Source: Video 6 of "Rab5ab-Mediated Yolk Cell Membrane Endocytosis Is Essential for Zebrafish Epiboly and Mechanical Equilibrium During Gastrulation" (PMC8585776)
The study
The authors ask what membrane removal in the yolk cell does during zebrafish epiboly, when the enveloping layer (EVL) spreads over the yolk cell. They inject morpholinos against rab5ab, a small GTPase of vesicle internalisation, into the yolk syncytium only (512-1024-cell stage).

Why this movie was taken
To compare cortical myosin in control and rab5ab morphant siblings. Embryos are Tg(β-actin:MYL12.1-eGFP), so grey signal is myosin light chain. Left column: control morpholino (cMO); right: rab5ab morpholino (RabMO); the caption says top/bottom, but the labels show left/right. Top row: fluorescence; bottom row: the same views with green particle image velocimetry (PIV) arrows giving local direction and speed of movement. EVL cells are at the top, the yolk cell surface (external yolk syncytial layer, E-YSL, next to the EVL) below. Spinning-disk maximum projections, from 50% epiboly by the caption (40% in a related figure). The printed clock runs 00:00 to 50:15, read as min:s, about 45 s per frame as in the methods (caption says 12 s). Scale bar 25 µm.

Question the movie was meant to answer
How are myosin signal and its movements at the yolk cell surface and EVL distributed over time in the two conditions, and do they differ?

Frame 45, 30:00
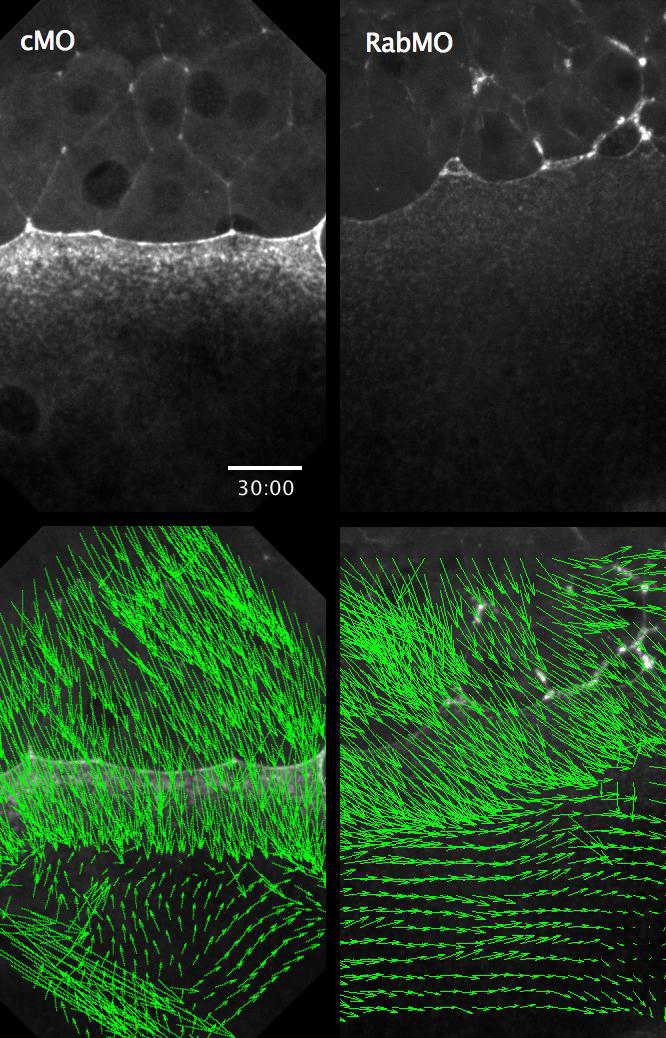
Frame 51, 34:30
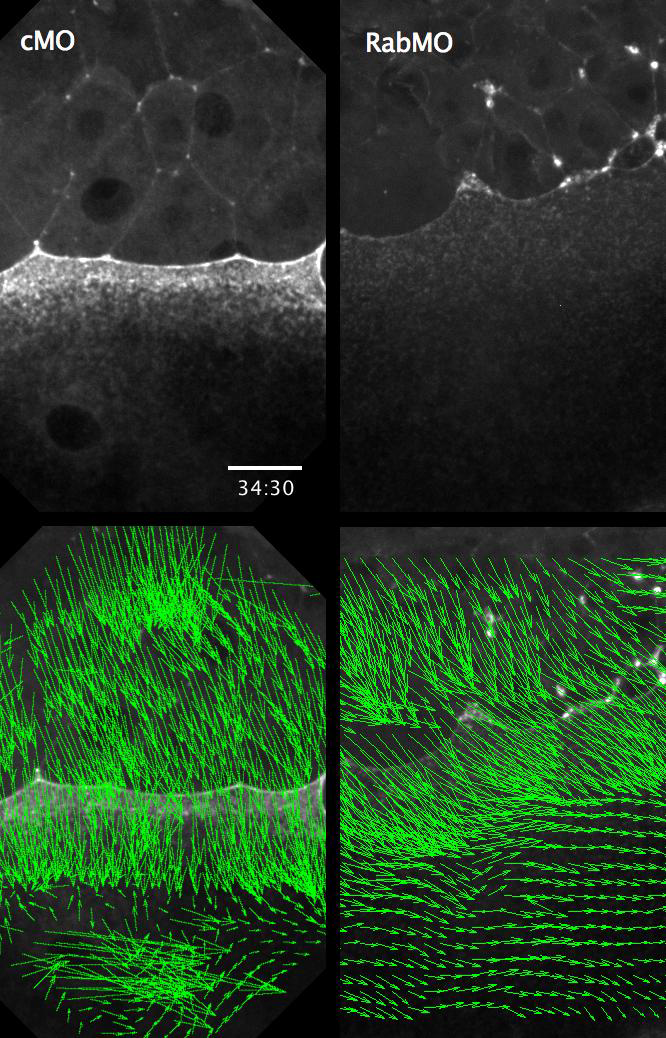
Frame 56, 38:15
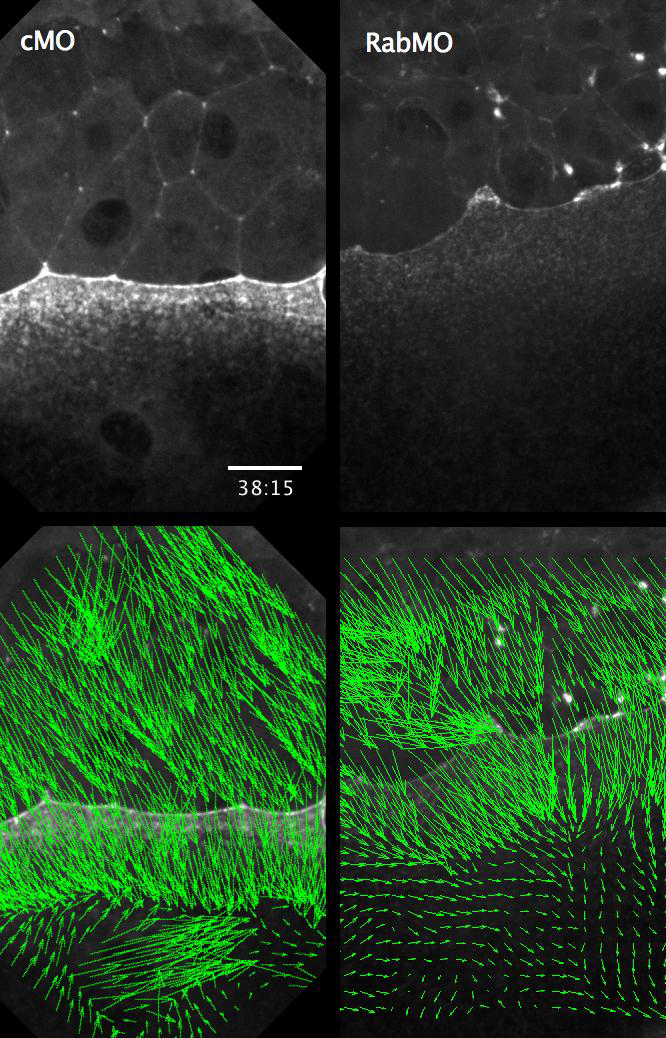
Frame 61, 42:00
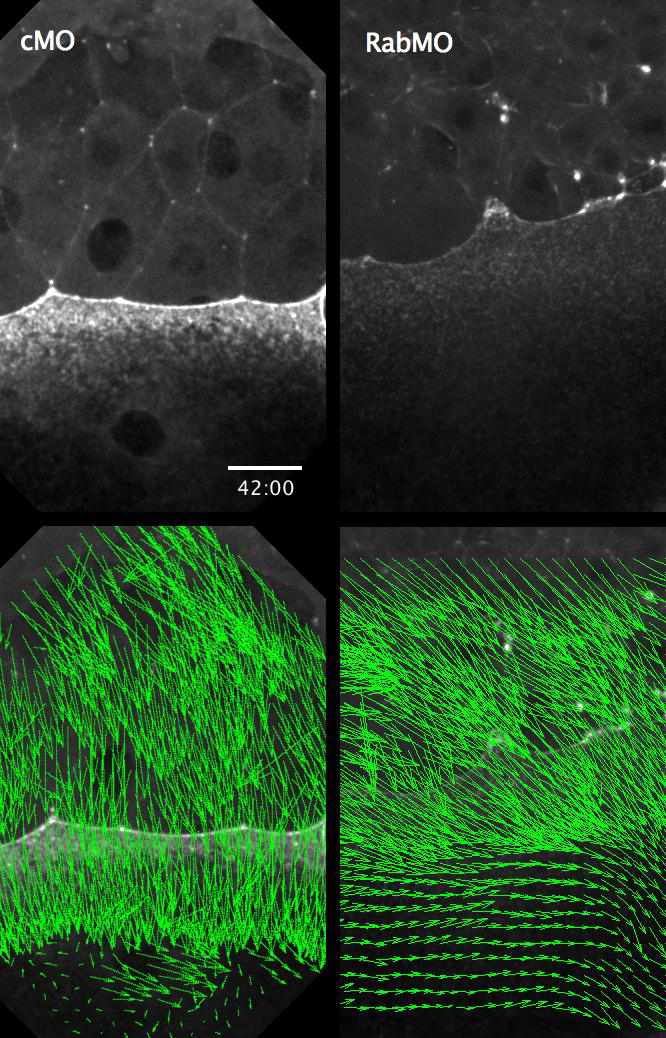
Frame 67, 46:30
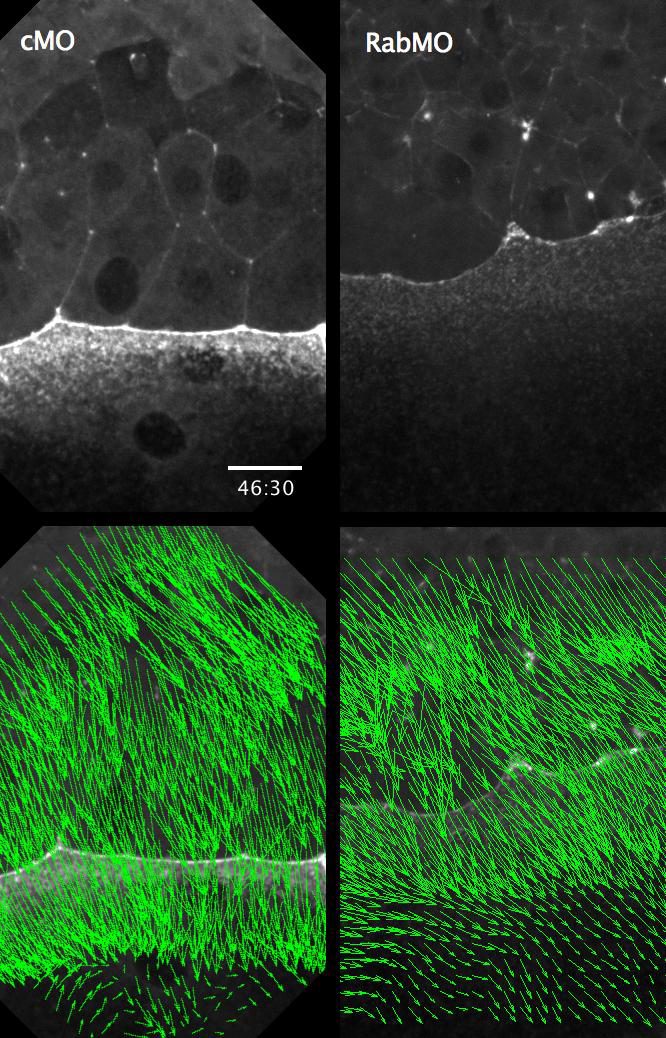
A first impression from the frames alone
A yolk nucleus appears to glide quickly parallel to the EVL margin, then brake abruptly. Seen: the patch enters the view by about 28:30-30:00 and moves sideways by some 35 µm in about 8 min (over 4 µm/min, faster than the margin). After about 38 min it slows to about 1 µm/min and hardly moves vegetally, while local cortical inflow has another direction. Established: external yolk nuclei move vegetally in epiboly and the yolk has microtubule arrays. Inference: fast circumferential gliding against the cortex followed by near arrest suggests motor transport or a pull from a neighbouring nucleus rather than cortical carriage. The sideways direction is not explained by the background.

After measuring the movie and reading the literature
A yolk nucleus glides sideways, then brakes
In one control zebrafish embryo, one dark oval, very probably a nucleus of the yolk cell, travels sideways about 34 µm in 7.5 minutes while the surface myosin layer around it shows no matching sideways motion, and then slows about four-fold within one or two frames.

The cause of this movement is untested: the movie has no nuclear marker, no microtubule label and no depth, and the behaviour was seen in 1 of 3 exposed yolk patches (1 of 2 control, 0 of 1 morphant), one embryo per condition.

The movement itself is real. In the control embryo a sharp dark oval of about 17 x 12.5 µm enters from the left at frame 43 and can be outlined in every frame to 72. It is very probably an external yolk syncytial nucleus, since the source paper labels similar dark ovals as such. In frames 46-56 it moves 33.8 µm parallel to the margin and 5.8 µm vegetally in 7.5 min, accelerating to 5-6 µm/min. Its speed then falls from 3.9 to 1.0 µm/min in one frame and averages 1.2 µm/min, with a second smaller push at frames 63-64. About 0.5 µm/min of this is field drift. Nothing in the frame sequence suggests a splice. Speeds rest on the printed clock, which Methods support against the caption.

The key test was whether the surface carries the nucleus. Fine myosin texture around it moves 0-0.2 µm/min sideways when the nucleus moves about 4.5. Over longer lags it drifts slowly animalward, with no lateral component and no correlation at the nucleus's displacement. Its zero-shift correlation decays, so this is not a fixed camera pattern. Cortical carriage is therefore unlikely. However, coarse signal vegetal to the nucleus moves about 1.2 µm/min and a halo travels with it. Deep local streaming remains the main rival.

Nor does the belt time the brake: its bright edge was still short of the nucleus, and the margin 52 µm away. No exposed nucleus was close.

Microtubule transport is the best explanation, at about 55%, from literature only. Opened papers describe vegetal migration of yolk nuclei that needs microtubules and LINC proteins, a surrounding microtubule mesh and horizontal EB3 in this layer. The direct precedent, Fei 2019, could not be opened.

Against any general claim, the second control patch moves mainly vegetally and the morphant patch only drifts. The source text passages and Figures 3 and 5 do not report the glide. What remains is one lateral instance of a known kind of nuclear movement.

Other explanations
1. Carriage by surface myosin flow: test run and contradicted; fine texture has no matching lateral motion, also over longer lags, and fixed pattern is ruled out. About 3%.
2. Local streaming beneath the cortex: test incomplete, since a maximum projection cannot separate depths. For: halo and coarse signal move partly with the nucleus (about 1.2 µm/min). Against: coarse texture ahead moves only about 0.4, near drift. About 28%.
3. Pull from or contact with another nucleus: no exposed patch close at the brake; a dark lens under the EVL margin lay about 60 µm away by eye. Neighbours out of view cannot be excluded. About 8%.
4. Braking by the myosin belt: at the brake the belt's bright edge (y 373) was still well short of the nucleus centre (y 434) and the margin was 52 µm away. Belt contact does not time the brake, but may explain the last near-stop.
5. Drift, refocus, lost frames: no matching jump in EVL or cortex, no repeats in frames 5-72. Under 3%.
6. Yolk granule, vacuole or cortical gap: disfavoured by size, smooth outline and halo; no marker. About 7%.

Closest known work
Nearest opened: PMC8248263 (Syne2b). Same: yolk nuclei migrate vegetally, time-lapse at 5-min intervals, Syne2b needed; cites Fei 2019 for dominant-negative Syne2a KASH slowing yolk nuclei, and D'Amico and Cooper 2001 for later dorsal and anterior convergence of some. Left as new: a fast run along the margin and an abrupt brake at 45 s resolution, in one nucleus.
Fei et al. 2019 (cargo model, Development 146:dev169664): the direct precedent, searched for but not in the open collection, NOT opened. It may contain lateral movements, so novelty is capped.
PMC12912265 (Camsap2a; opened): vegetal migration needs intact microtubules; Fig. 2E legend marks "horizontal EB3-GFP" in the E-YSL. No lateral nuclear run in passages read.
PMC8904445 (dclk2-GFP asters; opened): nuclei re-emerge at about 65% epiboly and move vegetally; nocodazole halts their epiboly.
PMC12132318 (Dachsous; opened): restates vegetal transport along microtubules.
PMC7058935 (Fak1a; opened): altered nuclear distribution; actin bundles link cortex to nuclei.

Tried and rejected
First segmentation locked onto the black corner and was discarded. Fixed-pattern explanation for the still cortex tested and rejected; at 12-frame lag the correlation is too weak (about 0.09-0.12) to use.
Measurements against the reading: coarse texture and halo partly co-move; the second control patch has 1.3 µm/min lateral and 2.5 µm/min vegetal speed in frames 65-72, mainly vegetal (the search window followed an eye-set path, and an earlier template tracker gave 0.28 and 1.3, a check, so its lateral speed is uncertain); the morphant patch moves 0.47 µm/min laterally where its yolk texture drifts 0.38, so it does not glide. The nucleus does not fully arrest. Signal left after its passage is confounded by the advancing belt. Movies 1, 2, 3, 7 gave no comparable nucleus; the dark disc in Movie 2 is the bleached region.

